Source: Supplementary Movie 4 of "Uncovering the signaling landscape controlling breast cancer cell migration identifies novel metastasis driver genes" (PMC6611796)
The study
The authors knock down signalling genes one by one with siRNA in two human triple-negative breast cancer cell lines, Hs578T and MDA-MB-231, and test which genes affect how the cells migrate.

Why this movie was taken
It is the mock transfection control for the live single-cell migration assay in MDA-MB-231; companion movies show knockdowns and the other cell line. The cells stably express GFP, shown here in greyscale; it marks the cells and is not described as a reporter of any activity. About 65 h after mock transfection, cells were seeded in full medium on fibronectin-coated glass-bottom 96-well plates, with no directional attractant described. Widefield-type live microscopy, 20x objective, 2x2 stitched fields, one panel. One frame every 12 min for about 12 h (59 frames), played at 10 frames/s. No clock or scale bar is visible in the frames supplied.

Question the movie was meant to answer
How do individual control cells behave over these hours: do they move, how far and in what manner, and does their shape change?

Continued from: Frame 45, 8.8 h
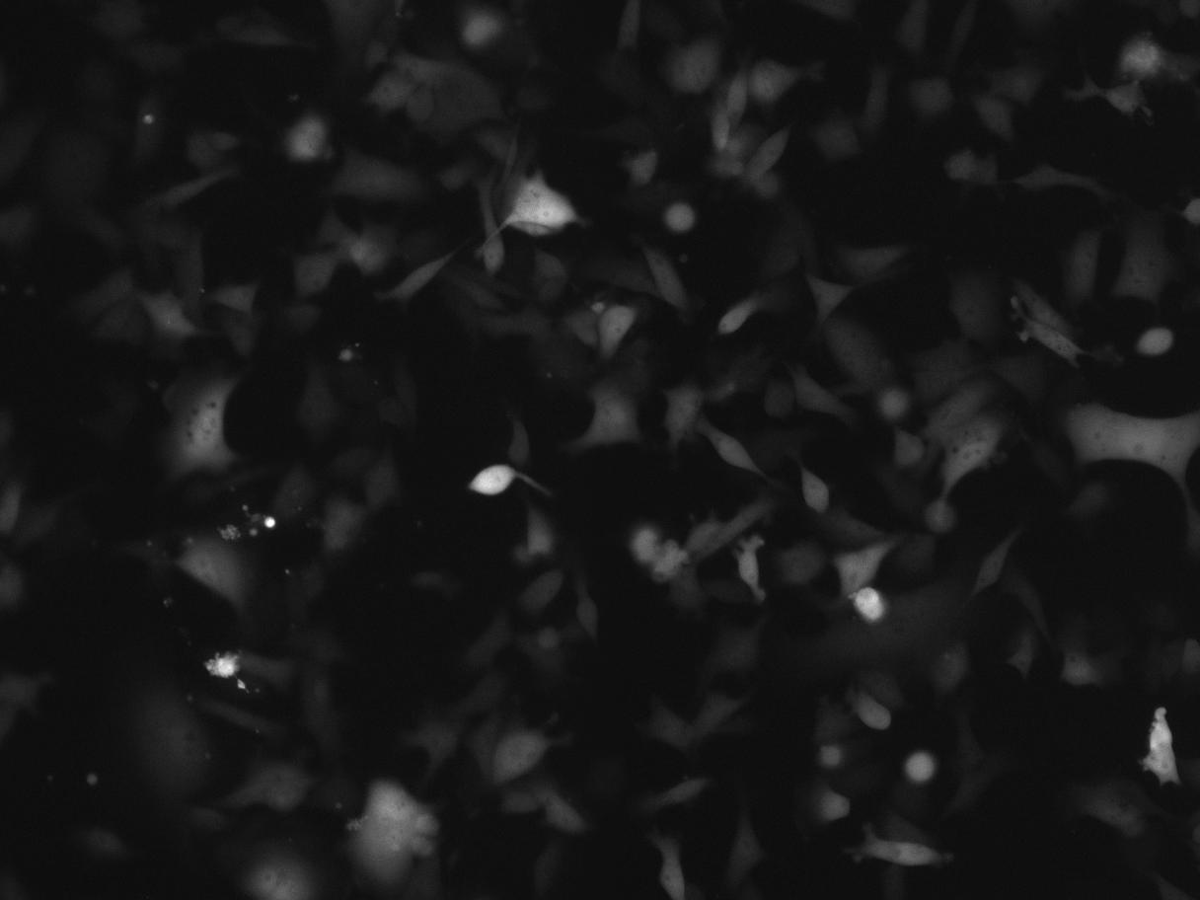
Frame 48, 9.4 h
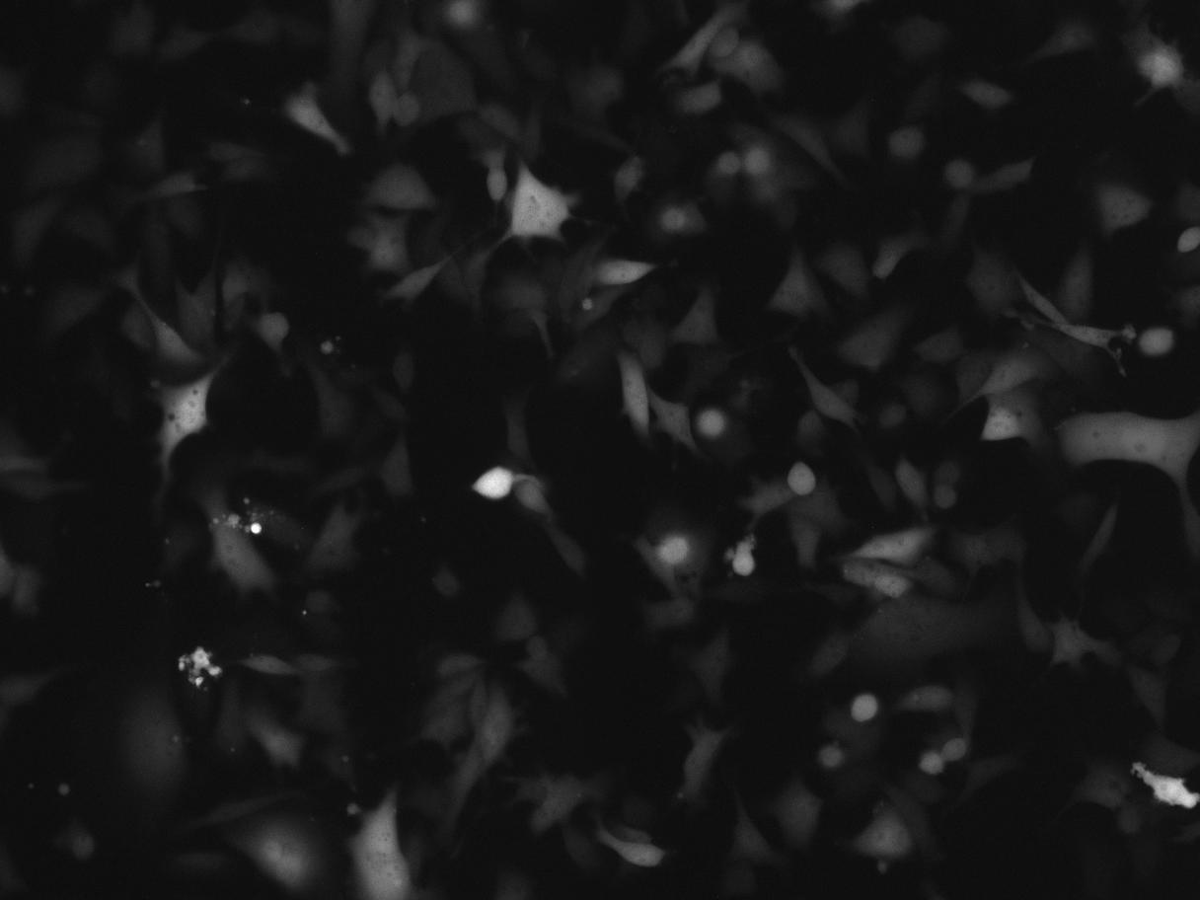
Both candidates for mitotic entry divide, confirming that reading. The sphere beside the broad upper cell is two smaller, equal spheres by 9.0 h; the lower-right one stays round to 9.0 h and is two cells by 9.2 h, still touching at 9.4 h.

Right of centre, the compact pair from the 4.6 h division, which had lost its cleft, finally re-spreads. At 9.0 h a smaller ball, with little more than half the earlier GFP signal, lies beside a flatter cell. The ball turns angular at 9.2 h and flattens by 9.4 h. Two daughters probably overlapped and re-formed integrin adhesions one after the other, which weakens my idea that cytokinesis regressed, although overlap hides the separation.

The proposed division below centre is now less certain: the lumpy pair resolves into one bright sphere over dim, flatter material, which may or may not be a re-spreading sister.

The bright far-right cell travels with a knobbly rear, so its blebbing was survivable. The knobbly cell right of centre contracts again into a blebbed ball, leaving its recovery unsettled. The lower-left bead cluster loosens further as its dim companion separates, supporting apoptosis.

The broad upper cell flattens into a many-cornered shape with little net travel, probably through competing protrusions. The tapered cell also stays put.

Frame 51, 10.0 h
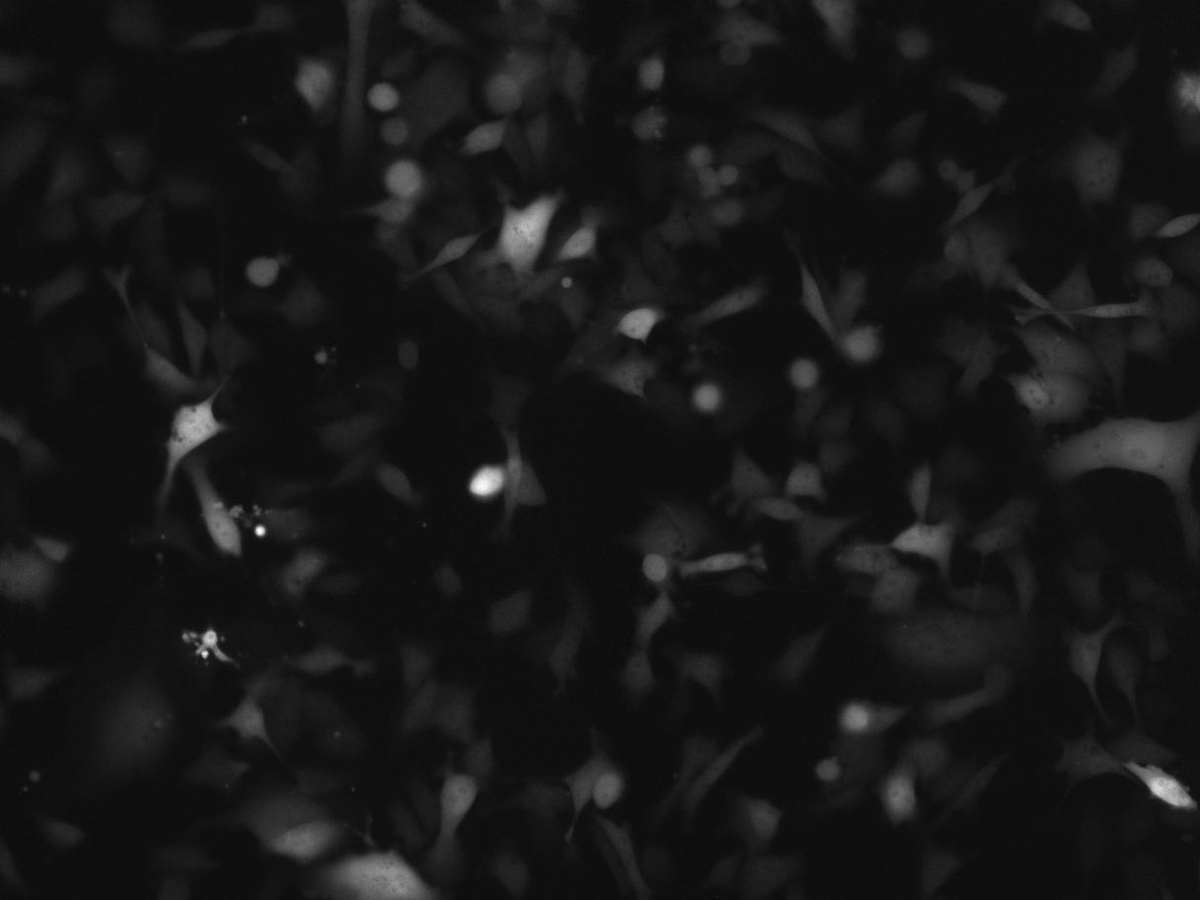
Two blebbed cells recover a migratory shape, which settles the fate of one of them. The knobbly ball right of centre becomes pointed at 9.6 h and is a slim spindle with a ragged end by 10.0 h, so its second contraction was also survivable. The far-right cell's knobbly rear smooths into a tapered tail, probably as its cortex reattaches to the membrane.

Just above centre, a spindle completes a clear crawling step: its front fans out at 9.6 h, then the trailing taper withdraws and the body shortens, about one body length ahead, by 9.8 h. That order fits Arp2/3-driven protrusion followed by myosin-assisted rear release.

In the small upper group of spheres, the larger one is replaced by two smaller ones at 9.6 h, another candidate division. Right of centre, a spindle and a triangular cell round up by 10.0 h; mitotic entry and reversible contraction are both possible. The broad upper cell makes and loses a spiky edge with little travel. The sphere below centre becomes angular, then smaller and dimmer, so its division stays unresolved.

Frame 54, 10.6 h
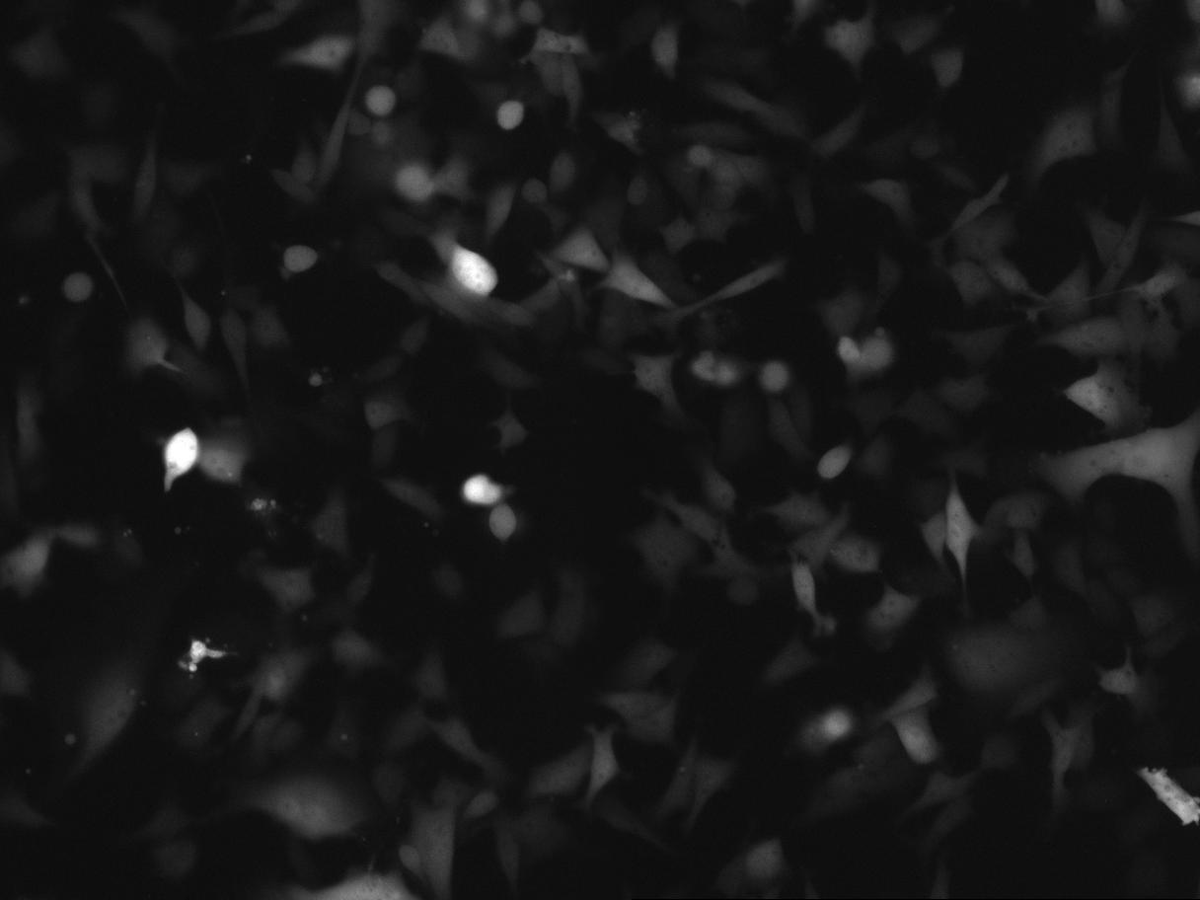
Several spread cells give up their extensions and contract at once, most abruptly in the last 12 minutes. The broad upper cell flattens and is left with a scalloped, spiky edge by 10.4 h, then collapses into a smooth oval with one remaining process by 10.6 h, probably through myosin contraction as its competing adhesions let go. Near the left edge, a cell that can be followed back to the early crescent becomes a teardrop, then draws its long tail almost into its body. The formerly tapered cell, now without its tail, is a bright, slightly bilobed ball, and the dim spindle touching it also becomes a compact oval. Reversible contraction and mitotic entry both remain possible.

Below centre, the last rounded body is replaced at 10.2 h by two flat, touching cells. That supports division with slow re-spreading, although one could be a neighbour.

Right of centre, the ragged-ended spindle shrinks into a blebbed lump by 10.2 h and is a spindle again by 10.6 h, pointing a new way, so contraction can reset its axis. The far-right cell turns ragged again, so the recovery I reported at 10.0 h was temporary. One of two neighbouring spheres lengthens and becomes lumpy, a candidate division without clearly separate daughters.

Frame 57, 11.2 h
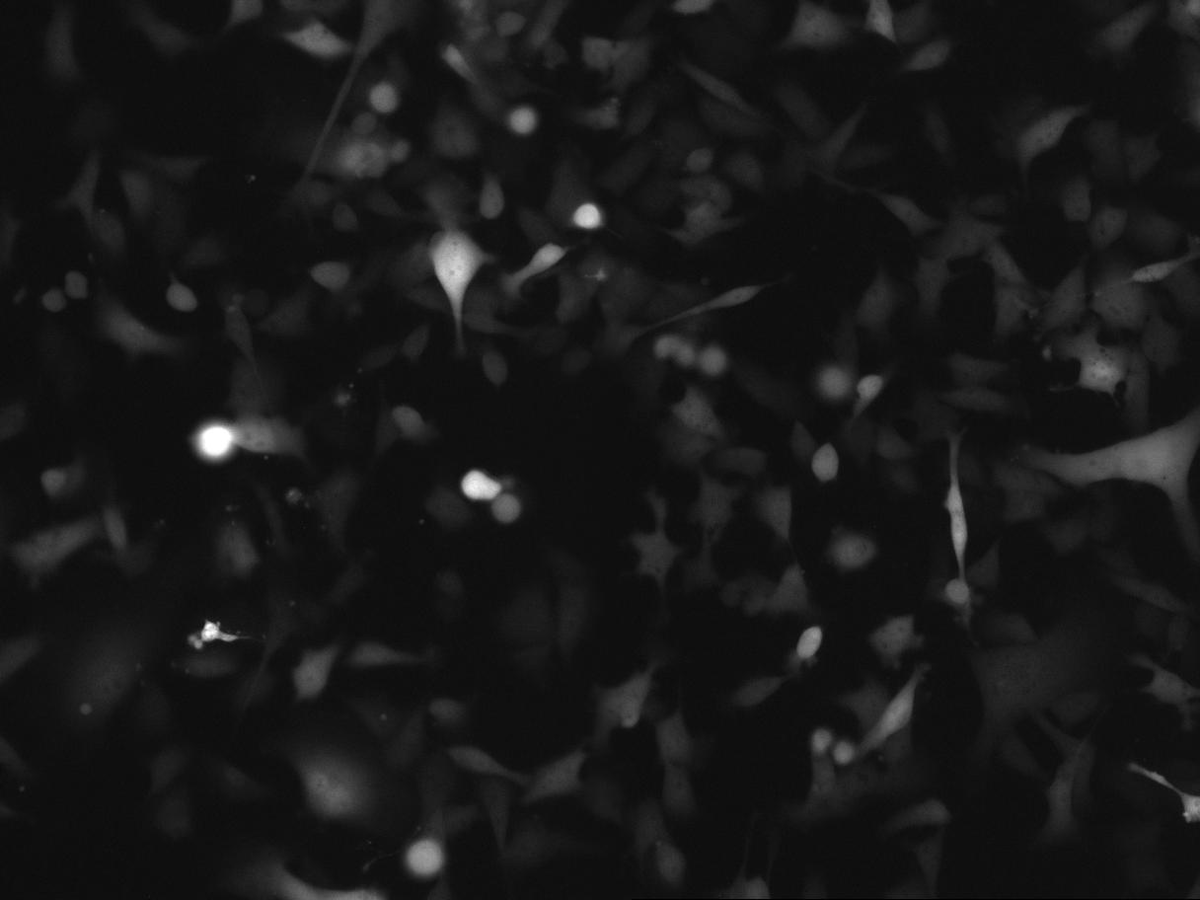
The broad upper cell undoes its collapse, so its 10.6 h rounding was reversible contraction, not mitotic entry. It re-spreads at 10.8 h, becomes many-cornered by 11.0 h and by 11.2 h is a teardrop with one long tail. Probably integrin adhesions re-formed at several sites, then myosin withdrew all but one extension, restoring polarity within about 36 min.

Three divisions are likely. The smooth sphere near the left edge and a ball at lower right are each replaced by two smaller spheres at 11.2 h. The lumpy cell in the neighbouring pair of spheres resolves into two small spheres, strengthening its candidacy.

The left-edge teardrop absorbs its tail, becoming a sphere by 10.8 h and staying round; the dim oval touching the formerly tapered cell does likewise. Both favour mitotic entry, unproven. The formerly tapered cell itself stays bilobed. A sphere in the upper group turns lumpy at 11.0 h, then ragged and dim: blebbing after division or death. A spindle just above centre and a teardrop at the lower edge apparently round up within the last 12 minutes.

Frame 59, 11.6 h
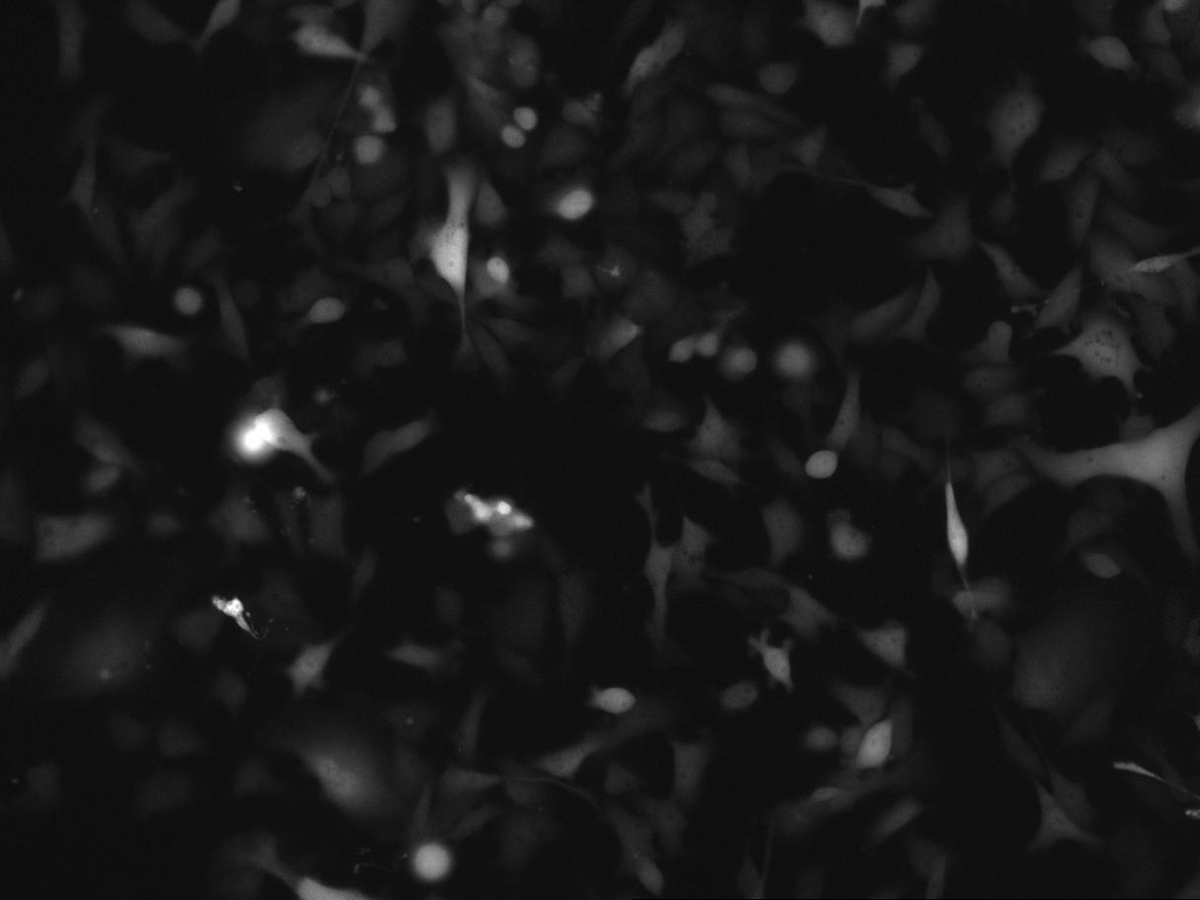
The broad upper cell builds a protrusion opposite its single tail. A corner appears at 11.4 h and becomes a long, thick process by 11.6 h, while the body and tail stay almost in place. This supports restored polarity: protrusion probably comes before body movement, with the tail still anchored. The spindle beside it contracts into a ball by 11.4 h and remains compact.

The cell just above centre that was round at 11.2 h is already an oblique oval by 11.4 h without daughters, favouring reversible contraction. In the upper group, a sphere is replaced by two smaller ones at 11.6 h, another likely division. The left-edge pair dims and flattens by 11.6 h, probably re-spreading.

The formerly tapered cell, bilobed left of centre, fragments into lobes by 11.4 h and a ragged cluster by 11.6 h. Long stalling, loss of both ends and rounding therefore preceded probable death, though vigorous blebbing is still possible. The left-edge cell that rounded by 10.8 h, now the brightest in the field, shifts more than one diameter while touching a crawling neighbour. A round, weakly attached cell that was recently spread is probably being pulled along. These controls therefore remain motile and change shape asynchronously to the end.

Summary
MDA-MB-231 cells crawl as individuals: a front protrudes, the body follows and the rear lets go. Known mechanisms, not visible here, are Arp2/3-driven actin assembly, integrin adhesion and myosin contraction. The cells were already spread at 0.0 h and moved in different directions throughout, making only transient contacts.

Tails stretched into threads and then released quickly (2.6–3.2 h). A spindle near the centre fanned out, then withdrew its rear about one body length ahead (9.6–9.8 h). Cells with competing ends gained little ground: the tapered cell stayed stretched until about 8 h, rounded without moving on, and fragmented at 11.4–11.6 h. Polarity was repeatedly lost and rebuilt, as when the broad upper cell collapsed at 10.6 h and was a tailed teardrop by 11.2 h.

Proliferation and probable death ran alongside migration. The bright central cell divided at 6.0–6.2 h and its daughters re-spread by 7.0 h; a neighbour divided at 7.6 h. One pair that divided at 4.6 h stayed compact until 9.0–9.4 h. Two bead clusters at lower left (3.8 and 8.4 h onward) suggest apoptosis; the second came from a cell that had crawled for about 6 h. Some blebbed cells recovered.

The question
The movie largely answers this in relative units. Control cells clearly move, individually and without an evident common direction: displacements show no sustained shared drift. Their shape changes within 12–36 min among spindle, triangle, fan, teardrop and sphere. The manner is intermittent: steps of about a body width or length (3.8, 9.6–9.8 h), pauses, reversals (8.2–8.8 h) and stalled stretching (3.8–8.0 h).

There is no scale bar, so I express distance in diameters of a rounded cell. Cells that could be matched between frames moved a median of about 0.4 diameter per 12 min, roughly two per hour. The broad upper cell covered about 27 diameters from 0.6 h but ended only about 9 from there. The crescent cell covered about 33 in the whole movie and ended about 10 away. The tapered cell moved about 3 by 3.8 h, then less than 1 before 8 h. Paths about three times the net distance fit wandering. These few bright, followable cells are not a random sample, and cells that change shape strongly escape matching. In the paper's β1-integrin knockdown movie of the same line, the same measure gives steps about a quarter as long, which fits integrin-dependent crawling, but that compares one movie with one movie.

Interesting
1. Many cells round and re-spread without dividing (0.8–1.2, 10.6–11.2 h). This could be a contractile reset that lets a cell choose a new axis. I am confident of the reversible rounding, less so of its role. Label chromatin, actin and paxillin, compare directions before and after rounding, and inhibit ROCK or myosin.

2. Probable corpses and debris shift in step with living cells (3.2–4.4, 8.2 h), and so does a cell that had been spread less than an hour before it rounded (10.8–11.6 h, nearly three diameters). Carriage therefore may not require death: weak attachment could be enough. Carriage is moderately likely, engulfment speculative. Annexin V, a caspase reporter, a pH-sensitive dye and confocal sections would separate these.

3. A very broad cell enters at the far right by about 3.4 h, and its inner margin advances only about four diameters by 11.2 h, with smooth concave edges between drawn-out corners, while others rearrange. It may be slowed by strong adhesions under tension, perhaps because it is polyploid. I am fairly sure it is the same cell, though the field edge cuts it; the cause is a guess. DNA staining, traction force microscopy and laser cutting of an edge would test it.

